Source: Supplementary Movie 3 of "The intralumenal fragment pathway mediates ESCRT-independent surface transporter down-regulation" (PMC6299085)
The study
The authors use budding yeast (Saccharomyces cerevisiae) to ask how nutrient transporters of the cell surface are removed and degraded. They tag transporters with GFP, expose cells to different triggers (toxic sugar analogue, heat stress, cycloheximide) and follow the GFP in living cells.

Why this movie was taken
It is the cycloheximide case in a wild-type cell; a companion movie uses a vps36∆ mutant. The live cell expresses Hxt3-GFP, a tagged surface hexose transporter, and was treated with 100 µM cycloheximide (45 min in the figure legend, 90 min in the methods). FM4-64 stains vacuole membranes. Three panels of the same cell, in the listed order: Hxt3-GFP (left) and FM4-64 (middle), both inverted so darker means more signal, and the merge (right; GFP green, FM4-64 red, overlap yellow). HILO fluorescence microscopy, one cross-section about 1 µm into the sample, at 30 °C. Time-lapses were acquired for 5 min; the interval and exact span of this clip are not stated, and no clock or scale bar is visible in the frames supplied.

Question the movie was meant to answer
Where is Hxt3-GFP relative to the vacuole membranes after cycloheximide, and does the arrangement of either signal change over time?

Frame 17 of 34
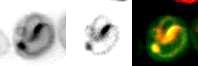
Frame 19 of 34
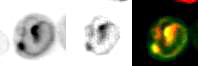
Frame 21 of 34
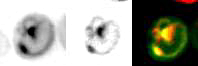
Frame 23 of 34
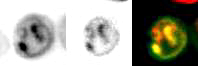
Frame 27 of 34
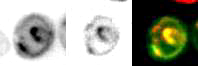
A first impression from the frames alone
The boundary opens at one edge and stays hinged as a mobile flap for many frames. Frames: the Hxt3/FM4-64 boundary fades at one side (17), swings into the lumen (18-19), and then folds, extends and curls while an arm to the former notch is seen again at 24-27 and 30-32. Established: in the intralumenal-fragment route, membranes merge around the contact rim and the enclosed disc is cut free. Inference: here rim fusion may stall part way, leaving cargo on a sheet still continuous with the vacuole surface, so that internalisation and release are separate steps. A hinge would also let Hxt3 diffuse back to the outer membrane.

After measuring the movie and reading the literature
A half-cut membrane flap during vacuole fusion
In one yeast cell, the wall between two merging vacuoles seems to come free on one side and hang as a flap before rounding into pieces, a half-cut intermediate that the same laboratory described in print in 2022.

When two yeast vacuoles fuse, they merge around the edge of their contact, and the enclosed disc of membrane is cast into the lumen as a fragment. The first reader saw the disc come free on one side and hang as a hinged flap before release.

This is one event in one cell, seen in one optical section. The two tests that would settle it, volume imaging of the rim and photobleaching of the flap, cannot be run on these files.

The images bear the description out in part. I measured the weakest FM4-64 barrier between the lobes. It is 71-122 in frames 1-17, then falls to 65, 51 and 24 in frames 18-20, below the outer wall's 30. But it does not stay open: it rises to 53-106 in frames 21-26, and drops to about wall level only from 27. At 21 the upper lobe looks closed again. So an open edge is measured in 7 of the 16 frames claimed. An FM4-64 arm to the former notch stands clear of the lumen in 12 of 16, is weak at 18, 24 and 25 and absent at 23; after the pieces separate it is gone at 33 but reads slightly above lumen at 34. The GFP arm test is uninformative: it also reports a link at 33-34, and the flap is clipped. If the Fig. 4e times are minutes and seconds, the phase lasts about 39 s.

By eye, 2 of 4 other movies look similar. In Movie 4 (vps36 delta, heat stress) a bar joins the lower-right wall with its other end free over about frames 31-47, yet a full boundary is seen again at 49 and 55. Movie 2 fades from one edge. Movies 1 and 5 are ambiguous.

The best reading is a partly severed boundary, the ordinary step before release. The main rival is an intact boundary tilting out of section; the re-closing in both movies keeps it alive. Stalling of rim fusion and return of Hxt3 to the outer membrane are untested.

The source paper shows one curled frame in Fig. 4e (0.52) and the final bodies (1.26), with no flap named in the passages I read. The same group's 2022 paper (PMC9584418) does describe it: a tube or flap connected to the outside membrane at one end and severed at the other, formed after partial fusion immediately before fragment formation, with earlier work cited. The finding is real in outline and already known. What is left is a rough duration and a hint of re-closing, which a shift of section explains as well.

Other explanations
(1) Section effect, about 25%: an intact, tilting boundary leaves the plane on one side and true fusion comes only at about frame 27-33. For: gap reads closed in 9 of 16 frames, upper lobe looks closed at 21, and in Movie 4 a complete boundary is seen again in FM4-64 at 49 and 55. Against: barrier below rim level at 20; upper lobe shrinks and the outline rounds up (by eye).
(2) Fragment fully detached by about frame 19 and only touching the rim, about 7%. For: GFP arm near lumen level at 20-24; FM4-64 arm absent at 23. Against: FM4-64 arm at 19-22 and 26-32.
(3) Small left-hand vacuoles or a second fusion supply the apparent arms, about 3%. For: small FM4-64 bodies on the left rim fade over 22-28.
Bleaching alone: FM4-64 mean falls from about 35 to 20, which lowers late barriers and weakens late arms but does not explain an edge gap at 20 that closes again. Unlikely.

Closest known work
PMC9584418 (PLoS Genet 2022; opened by passages), the nearest: in its videos a 'lumenally protruding tube or flap connected to the outside membrane on one end and severed on the other side is a structure formed after partial Rab- and SNARE-dependent fusion of two vacuoles immediately prior to ILF formation', citing earlier work. Same: organism, laboratory, imaging, flap and its place before ILF release. Differs: Mup1/Ste3 cargo, ESCRT mutants. Left as new: only a rough duration in one wild-type Hxt3 cell (up to about 39 s, interval inferred) and a hint of re-closing, which the section effect also explains.
PMC11498936 (eLife 2024; opened by passages): cites yeast vacuoles as fusing at vertices with release of the boundary membrane; its own data are explosive and bridge fusion in mouse endosomes; no flap in passages read.
PMC6299085: source paper. PMC5231899: tried, not in the open collection.

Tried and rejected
Solidity of the FM4-64 outline as a fusion marker: mask broke in several frames (0.67-0.82 at 21, 28, 31, 34), not used. First barrier run failed at 23-24 (value 260, seed outside the lobe); rerun with other seeds. The lower-lobe null barrier read 1-26 up to frame 28 but 41-57 in 29-32, when the flap crosses it. GFP arm continuity rejected because it also reads as joined at 33-34. Eight literature searches gave no earlier open paper on the flap.

